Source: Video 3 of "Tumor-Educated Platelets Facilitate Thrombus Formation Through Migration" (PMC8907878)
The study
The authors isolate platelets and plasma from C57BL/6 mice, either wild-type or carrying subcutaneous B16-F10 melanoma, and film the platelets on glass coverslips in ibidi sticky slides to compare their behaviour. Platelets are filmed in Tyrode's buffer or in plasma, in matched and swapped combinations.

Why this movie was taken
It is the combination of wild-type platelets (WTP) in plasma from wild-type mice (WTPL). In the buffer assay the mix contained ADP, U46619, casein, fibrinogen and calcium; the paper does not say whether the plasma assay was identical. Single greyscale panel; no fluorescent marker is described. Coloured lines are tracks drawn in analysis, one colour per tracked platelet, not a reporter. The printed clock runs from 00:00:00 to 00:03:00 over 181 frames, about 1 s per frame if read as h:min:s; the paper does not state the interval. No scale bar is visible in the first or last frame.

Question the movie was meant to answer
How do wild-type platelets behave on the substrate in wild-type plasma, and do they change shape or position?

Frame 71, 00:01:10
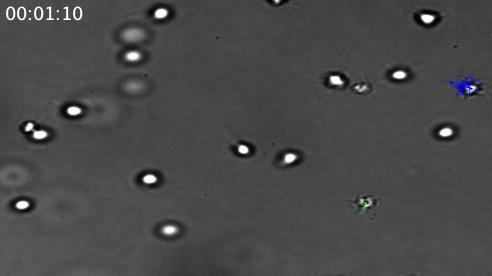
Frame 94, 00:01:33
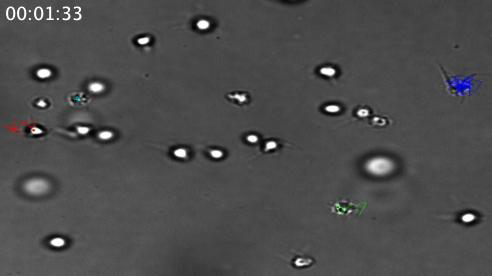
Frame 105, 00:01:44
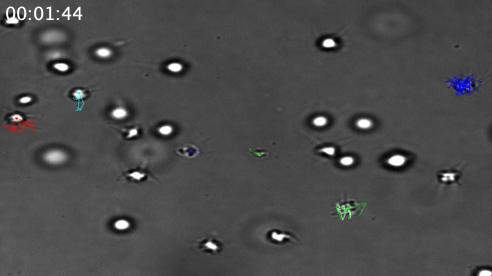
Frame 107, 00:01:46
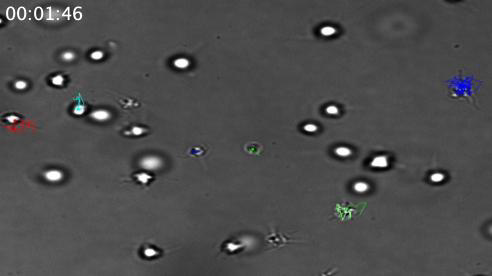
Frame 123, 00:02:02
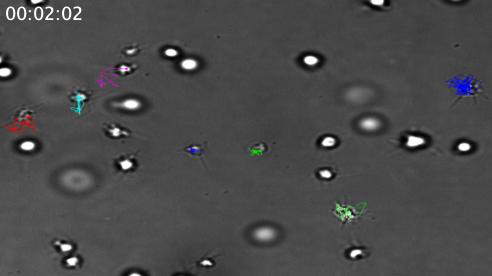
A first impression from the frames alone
Four captures line up in a diagonal row, in order, along a lane that roaming platelets occupied earlier. Seen: half of the eight tracked platelets (far-left, inner left, its neighbour, upper-left) lie close to one oblique line, one to three body widths apart. They were captured in sequence along it: about 01:11, 01:22, 01:48 and 02:10. At 01:12, before three of them were held, a string of sharp and diffuse untracked platelets lay along almost the same diagonal. The notes treat these captures as independent. Inference: a hidden feature may guide them, such as a scratch, a protein streak, a fibrin or von Willebrand factor strand, or a local flow line. Alternatively each attached cell may help catch the next with long filopodia. Chance alignment is possible, because the pattern was chosen after seeing it.

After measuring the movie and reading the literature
Four platelets stick down in a row
In one film, four of eight tracked platelets settled one after another along a straight diagonal line; no guiding strand was visible and none of the five other films showed an ordered row like it, so coincidence is the simplest account and the cause is untested.

No test of cause can be run on this movie: it needs stained glass, removal of neighbours, or more fields. What follows is geometry from one film. 

Platelets in plasma wander above the glass, put out long thin processes, and sometimes become held. Four of the eight tracked platelets in this film form a diagonal row. They lie within 3 px RMS of a line 150 px long and begin to be tracked at frames 73, 87, 109 and 130, in order from the far left inward. The points where tracking began are as straight. The film is stretched sideways about 1.56-fold, which alters neither straightness nor order. 

The earlier 'lane' is weaker. The band was empty for 40 frames, then filled as the corner became busy. It does stand out just before capture, in the top 0.5-2% of bands, but a parallel band is nearly as full. The string at frame 73 is a passing line-up at different heights. 

Random placement gives four of eight points this straight 11% of the time, 1% with order, and 0.02% with compactness too. Those limits were set by the row itself. With a looser rule a compact ordered row appears in 1.5% of eight-point films, or 6% over four films; rows meeting only one of those conditions are commoner, 24-36%. None of five other movies has an ordered row like it; one buffer film has a short unordered one. 

The evidence for a cause is mixed. A faint line score along the row came mainly from dust; what remained was borderline. Processes span the gap between the second and third platelets, and one of six directions tested shows a bias. Across four plasma films, 16 of 25 tracked starts were closer than the median expected to an earlier one (p 0.03; 0.054 without this film), in a test that leans towards closeness. That favours mild clustering at most, not a line. 

Fig. 2D shows the finished row without comment, and the text does not discuss arrangement. The nearest known work shows platelets following printed protein lines and probing with filopodia. What is left as new is a single ordered row of four. 

Verdict: geometry confirmed, guidance undetermined. Coincidence in a crowded corner is most likely (67%), then neighbour help (20%), then a hidden streak (10%). If it is coincidence, nothing new is left beyond ordinary platelet attachment.

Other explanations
1. Neighbour-assisted capture, about 20%. The decisive test (blocking or removing a held neighbour) cannot be run. For: processes span the gap between second and third platelets in frames 111-120, another towards the first around 120-126 (by eye); the third cell's processes favour the second 1.75x (93rd percentile). Across 4 plasma movies, 16 of 25 tracked starts were nearer an earlier one than the median roaming platelet (mean percentile 0.39, one-sided p 0.03); without this movie 11 of 18, p 0.054. That test is biased towards closeness: the pool left out positions under 18 px, one Video 4 pair lies at 15 px, and settling is uneven across the field. Against: only 1 of 6 directions along the row is clearly raised (others 0.77-1.08); contact seen after capture does not show cause; assistance predicts clusters, not a line. An earlier uncorrected profile looked more favourable but shared its bias with isolated cells. 
2. Hidden adhesive streak (scratch, fibrinogen, fibrin, VWF), about 10%. Staining cannot be done on a movie. For: straightness; late band excess. The raw line score beat 150 of 150 random lines. Against: with dust specks clipped it changed sign and place and fell to the 94th-96th percentile. An invisible film is not excluded. 
3. Flow line, about 2%: displacement in this corner in frames 50-71 averaged (4,1) px, not along the row, and about zero afterwards (weak test). 
4. Tracking choice sharpening the row, about 1%: the authors' selection rule is unstated.

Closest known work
PMC3197646 (passages opened) is nearest: platelets adhere and spread only on printed fibrinogen or collagen, including narrow stripes, and bridge gaps up to 5 um with filopodia. Same: adhesion can follow a line and filopodia probe nearby sites. Differs: designed patterns; no time-ordered capture on unpatterned glass in plasma. 
PMC7666582 (passages opened): platelets migrate up fibrinogen density differences. Same: local ligand sets position. Differs: migration after attachment. 
Not opened, titles and openings only: PMC7281675, PMC4776100, PMC8652131 on VWF strings. 
Left as new: one spontaneous ordered row of four, which may be coincidence. No paper found describes it.

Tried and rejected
Stretch as cause of alignment: stretch is real but keeps lines straight. Later drift into line: capture-time positions are equally straight. Permanent lane: empty in frames 1-40. Static line: the raw hit was mostly dust; after clipping a borderline value remained at a different offset and sign. Filopodia along the row: the first profile was confounded by anisotropy; corrected, 1 of 6 directions raised. Instantaneous four-blob rows: most sampled frames had none, frame 114 had seven, dense frames skipped, so not used as a null. Closeness to earlier captures: weak trend, p 0.03, test biased.

